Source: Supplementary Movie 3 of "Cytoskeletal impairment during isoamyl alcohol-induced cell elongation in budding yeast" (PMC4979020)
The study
The authors treat haploid Saccharomyces cerevisiae with isoamyl alcohol (IAA), a fusel alcohol that alters yeast growth, and film fluorescently tagged cytoskeletal and associated proteins in single living cells.

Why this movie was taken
It is one of a pair, with and without IAA, following Bud6, an actin-binding protein. Cells are strain EY0986/GFP-Bud6, and the GFP signal, shown here in greyscale as brighter spots over the cell image, reports where Bud6 is. Cells were grown in liquid YPD for 16 h with or without 0.5% IAA, then filmed on YPD agar with or without 1% IAA. The supplement lists this movie as the one with 1% IAA, but the main text's use of another movie in the series suggests the with/without order may be swapped, so the treatment is unsure. Single panel, one image every 2 min, printed clock from 0 to 226 min. No scale is given for the movie.

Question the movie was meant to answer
Where is Bud6 in the cell over time, does its position change as the cell grows, and when?

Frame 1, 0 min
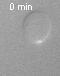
A single haploid budding yeast cell has Bud6 gathered at one pole, which suggests it has already chosen a growth site. The cell is ovoid, with no clear bud, and GFP-Bud6 forms one flattened patch along the cortex at that end. The patch is brighter than the shading that outlines the neighbouring cell edge, so it is probably real signal rather than edge contrast.

In other work, Bud6 belongs to the polarisome, with Spa2, Pea2 and the formin Bni1. Cdc42 marks the site, and Bud6 delivers actin monomers to Bni1 and helps it nucleate actin cables. Myosin V carries secretory vesicles along those cables, supplying membrane and wall enzymes to the growing surface. Bud6 also helps cortical capture of microtubules. It normally sits at the incipient bud site, then the bud tip, and collects at the neck as the cycle proceeds toward cytokinesis.

The movie asks whether Bud6 keeps to that schedule. Isoamyl alcohol can drive haploids into elongated, filament-like growth, which might hold Bud6 at the tip longer, but whether this cell is treated is uncertain. One frame cannot separate a new bud site from a patch left at an old division site; a bud emerging beneath the patch would favour the first.

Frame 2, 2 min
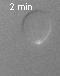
The cell keeps Bud6 at the same pole, with no second patch elsewhere on the cortex and no clear bud beneath it. The patch looks slightly more compact and sits marginally farther out, but the cell edge is also sharper and the whole image darker, so a focus or exposure shift could explain both. I would not call this growth or loss of Bud6 yet.

In other work, polarity proteins such as Cdc42 exchange at the cortex within seconds to tens of seconds, while feedback and actin-based delivery hold the cap in place. If Bud6 here is similarly mobile, a patch that lasts 2 min is probably being actively maintained, although a stable remnant at an old division site would look the same. Two minutes is also short against a budding cycle of roughly 90 min or more, so the lack of a bud does not yet argue against a new growth site.

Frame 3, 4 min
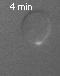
The cell still holds Bud6 at the one pole, and no bud has appeared beneath it, so polarity has stayed on a single site for the first 4 min. The bright edge shading beside the patch has faded and blurred while the patch remains distinct, which strengthens the earlier reading that it is GFP-Bud6 and not edge contrast. The flank leading to the patch looks a little straighter, as if the cell tapers toward that pole, but the outline has also softened, so a focus change could explain this. The whole image has darkened again, so brightness cannot show whether Bud6 is being gained or lost.

One stable cap is what a cell would show if Cdc42 feedback had already settled on a winning site, as in other budding yeast work, but a remnant of the last division still fits. Outgrowth under the patch remains the deciding test.

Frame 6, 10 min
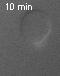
The cell has probably begun to bud at its Bud6 site. At 6 min the flat Bud6 patch has become a small outward point, and by 8 min it is a compact knob standing just beyond the mother's edge at the same pole. Outgrowth beneath the patch favours a new bud site over a remnant of the last division.

The patch's peak falls by about half between 4 and 6 min, while the mother's edge shading beside it stays equally strong. General defocus is therefore a poor explanation. Bud6 may be spreading from a flat cap over a larger, curved bud surface, or the bud may be rising out of the focal plane. In other yeast work, this is where Bud6 and Bni1 assemble actin cables that bring in secretory vesicles, while local wall remodelling lets turgor push the bud out.

By 10 min Bud6 looks dimmer again and more spread out, but the mother's outline has blurred too, so defocus may account for this rather than Bud6 loss. No separate neck signal is clear.

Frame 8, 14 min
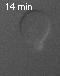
The cell now has a small bud, and Bud6 has moved out with its growing end, which settles the earlier question in favour of a new bud site. At 12 min Bud6 forms a compact spot just beyond the mother's edge. By 14 min the mother narrows into a short protrusion, with Bud6 signal toward its far end.

This fits the apical phase known from other yeast work, in which the polarisome stays at the bud tip and, through Bni1, keeps actin cables and secretory vesicles aimed there. Keeping Bud6 at the advancing surface would make the bud extend rather than swell evenly.

Bud6 looks fainter and more spread out at 14 min although the mother's edge is crisp. It could be redistributing over the bud cortex, or the bud may lie out of focus. A faint line across the bud base at 12 min does not persist, and the bright spot there at 14 min merges with edge shading, so neck recruitment is not shown.

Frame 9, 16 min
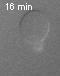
The bud still holds Bud6 at its far end, so growth probably remains aimed at the tip 8 min after the first bulge appeared. Bud6 forms a diffuse cap with its brightest part at the distal edge, barely farther out than at 14 min, so I would not claim measurable elongation over these 2 min. The persistent cap makes real Bud6 loss a less likely reason for the faint signal at 14 min, although the whole image has brightened and intensities cannot be compared.

The haze now spans more of the bud's width, and the mother's bright flank ends in a slight notch at the bud base. The bud may be widening as vesicles fuse over a broader cap, but the mother's outline is weaker, so defocus could also spread the signal. A faint streak crosses toward the bud base along the mother's margin. It resembles edge shading more than a neck ring, so Bud6 recruitment to the neck remains unshown.

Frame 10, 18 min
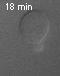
The bud keeps Bud6 along its far end and one adjoining side, and shows no measurable advance since 16 min, so the growth site has held without visible relocation. The mother's outline is now clearer, yet the bud signal remains a broad, soft cap. This weakens defocus as the reason for the spread, although the bud could lie at a different height from the mother, and its own edge shading may add to the signal on that side.

A cap wider than the original compact spot would probably spread vesicle delivery across the bud end, letting the bud widen as well as lengthen. That need not mean the apical phase is over: in other yeast work, Bud6 stays in the bud as it enlarges, and the switch to even growth usually comes later. The faint streak at the bud base is weaker and still joins the mother's edge shading, so it gives no support for a Bud6 neck ring.

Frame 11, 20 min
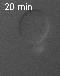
The bud has probably lengthened a little, with Bud6 still at its growing end. The haze now reaches slightly farther from the mother than at 18 min, and its brightest part has moved outward with the distal edge. The mother shows no clear change in size, which fits growth confined to the bud. The advance is small and the outline has softened again, so a focus change could account for some of it.

If the shift is real, the polarisome is travelling with the surface it helps build, presumably because vesicle delivery and Cdc42 feedback keep renewing the cap as new membrane is added.

A darker margin now marks the bud's opposite flank near its base, as on the mother's same side. The bud's bright flank may therefore be partly edge shading, which weakens my 18 min reading that Bud6 runs along that side. The mother's bright margin still curves into the bud base, so a neck ring remains unshown.

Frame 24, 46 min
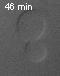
The bud has grown into a nearly round daughter about two-thirds as wide as the mother, while the mother shows no clear enlargement, so new surface is still going almost entirely into the bud. It has widened about as much as it has lengthened since 20 min, which suggests that growth has spread beyond the tip.

Bud6 stays with the advancing distal cortex through most of this: a small crescent at 24 min, a bright tip spot at 32 min, then a broader arc at 38 and 42 min. At 46 min that arc is barely brighter than the mother's edge shading. Bud6 may be dispersing as polarity relaxes; in other yeast work, Clb–Cdk1 drives the switch to even growth. One dim frame could also be defocus.

No neck signal separates from the edge shading. The round bud argues against strongly elongated growth here, but cannot identify the treatment.

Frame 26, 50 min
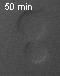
The bud still keeps Bud6 on its distal cortex, so polarity has not fully relaxed. At 48 min a broad arc lines the far end, and by 50 min it is a shorter, patchier crescent that stands out while the mother's bright edge shading has nearly faded. That contrast makes the crescent hard to explain as shading alone, and it weakens my 46 min suggestion that Bud6 was dispersing; the dim frame was more likely focus.

The daughter shows no measurable enlargement over these 4 min, and its rounded shape holds. A wide crescent would probably spread actin cables and vesicle delivery over much of the distal surface, allowing rounded growth without complete loss of polarity. The patchiness could reflect uneven Bud6 clusters, but at this resolution it could also be noise.

No distinct Bud6 signal appears at the neck, so the transfer expected before cytokinesis is not yet seen.

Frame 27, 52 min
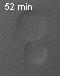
The daughter still carries Bud6 across its distal cortex and shows no measurable enlargement since 50 min, so there is no visible change of growth site. The patchy crescent is now a smoother, softer arc that reaches further up one flank. Because the clumps lasted only one frame, they were more likely noise than Bud6 clusters. The extension up the flank could mean that Bud6 is spreading over more of the cortex, as it might while polarity loosens, but this is also the side where the mother's edge shading is bright, so shading may supply part of it.

The daughter's base is outlined more clearly, with a dark margin curving across it and a faint bright streak on the mother's side. This paired contrast looks like two cell edges meeting at the neck. It does not show a Bud6 ring or a septum, so the cell gives no sign yet of shifting Bud6 toward cytokinesis.

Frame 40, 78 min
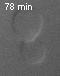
The cell has moved Bud6 from the bud's distal cortex to the neck, the shift expected as it prepares for cytokinesis. The daughter still has a bright Bud6 cap at 56 min, but from 60 min this thins to a rim like the mother's own edge shading, so little tip Bud6 may remain. At 68 min a compact bright patch appears at the neck. The signal there nearly doubles within one 2 min step, while the shading on both cells barely changes, so Bud6 recruitment explains it better than focus. It stays through 72 min, and at 74–76 min it resolves into a short streak across the neck with a second bright stretch on the mother's adjoining margin.

The daughter's far end has not advanced since about 50 min and she has widened only slightly, so tip growth is over. In other yeast work, polarisome proteins leave the tip during even growth and reappear at the neck as cytokinesis begins [PMC6737964]. Falling Cdk activity at mitotic exit redirects actin and secretion there, where the ring contracts and the septum is built; neither is visible here.

At 78 min the signal merges with the mother's bright margin beside the neck. This could be Bud6 kept on the mother's side, or edge shading; separation is not shown.

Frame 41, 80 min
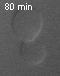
The mother and daughter show no clear change in size or position over these 2 min, so the pair still looks paused in surface growth, as expected if secretion has turned from the bud cortex to the neck. The signal on the mother's margin beside the neck weakens a little, while her flank farther away stays as bright as before. The two are now about equal, so this frame does not separate Bud6 held on the mother's side from edge shading, and the question left at 78 min stays open.

The daughter's distal rim is softer and a little broader, without a compact cap. This is more likely focus than Bud6 returning to the tip. The two cells remain in contact, and no septum or gap is resolved. Cytokinesis could be under way or already complete, since yeast daughters often stay attached until chitinase and glucanases digest the septum.

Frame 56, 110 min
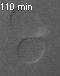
The mother has probably divided and started a second bud beside the old neck. At 86–88 min a bright line still lies on her margin at the neck. By 90 min the signal there has gone, she and the daughter meet along a flattened face, the daughter's outline is nearly complete and the pair has realigned. A change this abrupt, within one 2 min step, is what a loosened septum giving way would allow, although a focus shift contributes and the cells still touch.

From 90 to 108 min Bud6 is gathered at the mother's corner next to that contact, brighter than the daughter's whole shaded rim and more than twice as bright as the mother's own flank. At 110 min the signal reaches clearly beyond her edge, much like the first bud at 8 min. That makes edge shading alone unlikely. Budding next to the last division is the usual haploid axial pattern; in other work, Bud3, Bud4, Axl1 and Axl2 form the landmark, which acts through Rsr1 on Cdc42 [PMC10617600], and the new site lies beside the old division site, not in it [PMC3582507].

The daughter has enlarged slightly but shows no distinct Bud6 patch, consistent with the longer G1 known for small daughters. About 100 min between bulges suggests a fairly ordinary cycle, but cannot identify the treatment.

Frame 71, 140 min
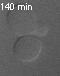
The mother has built a clear second bud beside her daughter, which confirms that the bulge at 110 min was a new growth site. Measured against the daughter, which shifts sideways together with the mother, the bud tip advances most up to about 130 min and little after. By then the bud is nearly half as wide as the daughter.

Bud6 again rides the growing end: a faint rim at 116–120 min, a bright compact tip patch at 124 min and a distal crescent at 130 min. It softens by 136–140 min, when defocus could mimic dispersal. The tip focus followed by a broader cap repeats the first bud, so the mother has probably rebuilt the polarisome, with actin cables again feeding secretion to one site.

The daughter shows no measurable growth and no distinct Bud6 patch, so she still appears to be in G1. The pale band along the contact looks like edge shading, so it is not evidence of Bud6 at either cell's neck.

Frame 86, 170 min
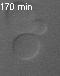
The mother's second bud shows no measurable growth over this half hour and has lost any distinct distal Bud6 cap. The bud is about as broad as it was at 130–136 min, roughly half her daughter's width, and its tip reaches no farther. Its rim at 140–158 min is weaker than the daughter's shaded edge, and at 170 min it is still no stronger and lies on the same side. A polarisome that has dispersed, with little directed secretion left, would look like this. However, the mother and bud lie at a different height from the daughter, so growth along the viewing axis would be missed and the moment of Bud6 loss cannot be timed.

At 146–164 min the mother's flank sharpens and a compact bright spot sits at her corner, exactly at the base of the bud, while the bud itself nearly vanishes at 160–164 min. The place is right for Bud6 at the second neck, and the spot is about twice as bright as her flank or more. It is no brighter than the shading on the daughter's lower margin, however, unlike the first neck signal, so it remains a candidate only. It fades when the focus returns to the bud by 166 min.

The daughter stays sharply outlined beside them, with no bud and no distinct Bud6 patch.

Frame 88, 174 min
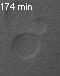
The mother's second bud shows no measurable growth over these 4 min, and neither it nor the daughter has a distinct Bud6 patch, so the cycle has not visibly moved on. The bud keeps its rounded outline beside the daughter and its place against the mother, who is too defocused to read. The bud's bright distal rim holds nearly constant strength and stays weaker than the daughter's shaded edge on the same side. That supports the 170 min reading that it is mostly edge shading, though a weak Bud6 cap within it cannot be excluded.

No bright streak crosses the bud base, so there is no evidence of Bud6 at the neck in this plane. If this bud repeats the first, it is probably in the quiet stretch when Bud6 has left the tip and the nucleus is dividing, but dispersed Bud6 would be too faint to see here. The daughter is outlined well enough to show that she has no bud and no clear cap.

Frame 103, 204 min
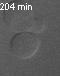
The mother's second bud still shows no measurable growth and stays about half as wide as the first daughter, so surface expansion there has largely stopped. Bud6 gives no direct sign of division. The first bud reached this width and went on to grow well past it, so this bud has stalled early, unless it is growing along the viewing axis, where these images cannot show it.

If this cycle matched the first, Bud6 should have reached the neck around 170–180 min. No patch stands out at the bud base from 176 to 200 min, when the mother is mostly out of focus. From 200 min part of her outline returns beside the bud, with only a weak bright corner at the bud base. The move to the neck was therefore missed, or has not happened. The bud's own bright flank, at 188 min and throughout, lies on the edge-shaded side and is weaker than the daughter's edge, so it is not convincing tip Bud6.

The daughter is sharply outlined and nearly as wide as the mother was at the start, yet has no visible bud more than 100 min after apparent separation. That could mean a long G1 or an arrest, and a bud directly above or below her would be missed.

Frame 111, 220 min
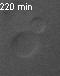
The mother's second bud still shows no measurable growth, and whether it has separated from her is undecided. Up to 218 min her outline is faintly visible beside it. At 220 min the focal plane shifts, the mother disappears and the daughter blurs, while the bud sharpens into a nearly complete circle about half the daughter's width. A finished septum would give that outline, but a focal plane that passes above or below a narrow neck would too.

The mother shows a small bright patch at her corner where the bud joins her, weak at 204–206 min and clearer at 210 and 214–218 min. This is where Bud6 would collect before or during the second cytokinesis. It is about as bright as the bud's own rim and dimmer than the daughter's shaded edge, whereas the first neck signal exceeded both cells' edges. Edge shading on the mother's margin could therefore supply it, and it vanishes with the focus at 220 min.

The daughter has no bud and no distinct Bud6 patch, so she still appears unpolarized.

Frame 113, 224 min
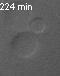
The mother's second bud shows no measurable growth over these 4 min, so it remains in the pause that has lasted since it stopped advancing. The bud's rounded margin persists through 222 min and is more complete at 224 min, including the side facing the mother. That would fit a septum closed between two cells, but the focal plane now passes through the bud and away from the mother, so a sharper circle is expected in any case.

At 224 min the bud's margin carries one or two small bright points near the contact, where 222 min showed a smooth bright arc. Bud6 left at the division site after cytokinesis could look like this, and in other yeast work polarity proteins do gather there. However, the arc's overall brightness does not change, the points appear in one frame and they lie on the edge-shaded side, so I would not call them Bud6. The mother is out of view, which leaves her corner patch and any third bud site untested. The first daughter is blurred but present, with no bud visible.

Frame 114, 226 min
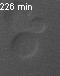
The mother's second bud shows no measurable growth or new Bud6 patch in these last 2 min, so the movie ends with the lineage still paused. The bright points on the bud's margin at 224 min are replaced by a smooth arc on the edge-shaded side, which makes noise more likely than Bud6 left at a division site. The bud's outline is less complete again, so the nearly complete circle depended on focus and a closed septum remains unproven. The first daughter beside it still has no visible bud.

Across the movie, Bud6 marks the site before each bulge, travels with the bud tip, spreads into a broader distal cap and then fades as growth slows. That fits a polarisome that directs secretion early and disperses later. Its move to the neck is well supported only in the first cycle, at 68–76 min, and is followed by a new patch on the mother beside that neck. The rounded buds and roughly 100 min between bulges show no filamentous growth; this movie alone cannot prove that IAA was absent.

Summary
Bud6 helps the formin Bni1 build the actin cables that carry secretory vesicles to a yeast growth site (known from other work). Here the cell held one Bud6 cap at a pole from 0 to 4 min, then pushed out a bulge beneath it at 6–8 min. Bud6 moved out with the bud tip by 12–16 min and spread into a distal arc by 38–52 min as the bud rounded. The bud's far end stopped advancing at about 50 min, and after 56 min the cap thinned. At 68 min Bud6 appeared abruptly at the neck and stayed through 76 min. The pair realigned between 88 and 90 min, which probably marks separation. Bud6 was then concentrated on the mother beside the old division site, where a second bulge appeared at 110 min. This bud carried tip Bud6 at 124 min and a distal crescent at 130–134 min, but its reach and width changed little after about 130 min.

The large, focused cell late in the movie is the first daughter. The second bud grew from the original mother, which lies beside the daughter and drifts out of focus.

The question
The movie answers this well for one full cycle. Bud6 lies on the cortex before budding (0–4 min), at the young bud's end (12–20 min), along the enlarging bud's distal side (38–56 min), at the neck (68–76 min) and then on the mother beside it (90–108 min). The second bud repeats the early steps at 110–134 min. A spot at its base at 146–164 and 210–218 min could be neck Bud6, but edge shading explains it equally well. Focus drift hides when Bud6 left the second tip.

The paired movie of the same strain shows a bud roughly two and a half to three times as long as wide. There Bud6 marks the tip to about 70 min and the neck only at about 132–160 min. Elongation and a prolonged tip phase are the expected effect of IAA, so the present movie, with round buds and neck Bud6 about an hour after the first bulge, is probably the untreated one and the supplement's labels are probably swapped. This is inferred from cell shape and timing in one small lineage per movie.

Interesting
1. The second bud stops about 16–20 min after its bulge, at a little under half the mother's starting width, whereas the first grew for over 40 min and was about three-quarters as wide at 52 min. No third bulge is visible 116 min after the second. If this cell is untreated, light damage, crowding or nutrient limits are likelier causes than IAA. Moderately sure of the stall in this plane; growth along the viewing axis could hide some. Test with z-stacks, labelled septins and nuclei, and a lower light dose.

2. The first daughter widens by only about a tenth after 80 min, to roughly nine-tenths of the mother's starting width, yet shows no bud by 226 min, more than two hours after apparent separation. Near-mother size without a bud suggests a G1 delay beyond simple size control, or the same arrest as the second bud. Fairly sure of her identity, less sure that no bud is hidden. Test with z-stacks and Whi5 localization.

3. Bud6 sits beside the old neck for about 20 min before the second bulge and may pass there directly from the neck. This fits an axial landmark recruiting polarity early next to, but not inside, the division site [PMC3582507, PMC10617600]. Fairly sure of the location, less of the direct transfer. Test with a Cdc42-GTP reporter and *bud3* or *axl2* mutants.

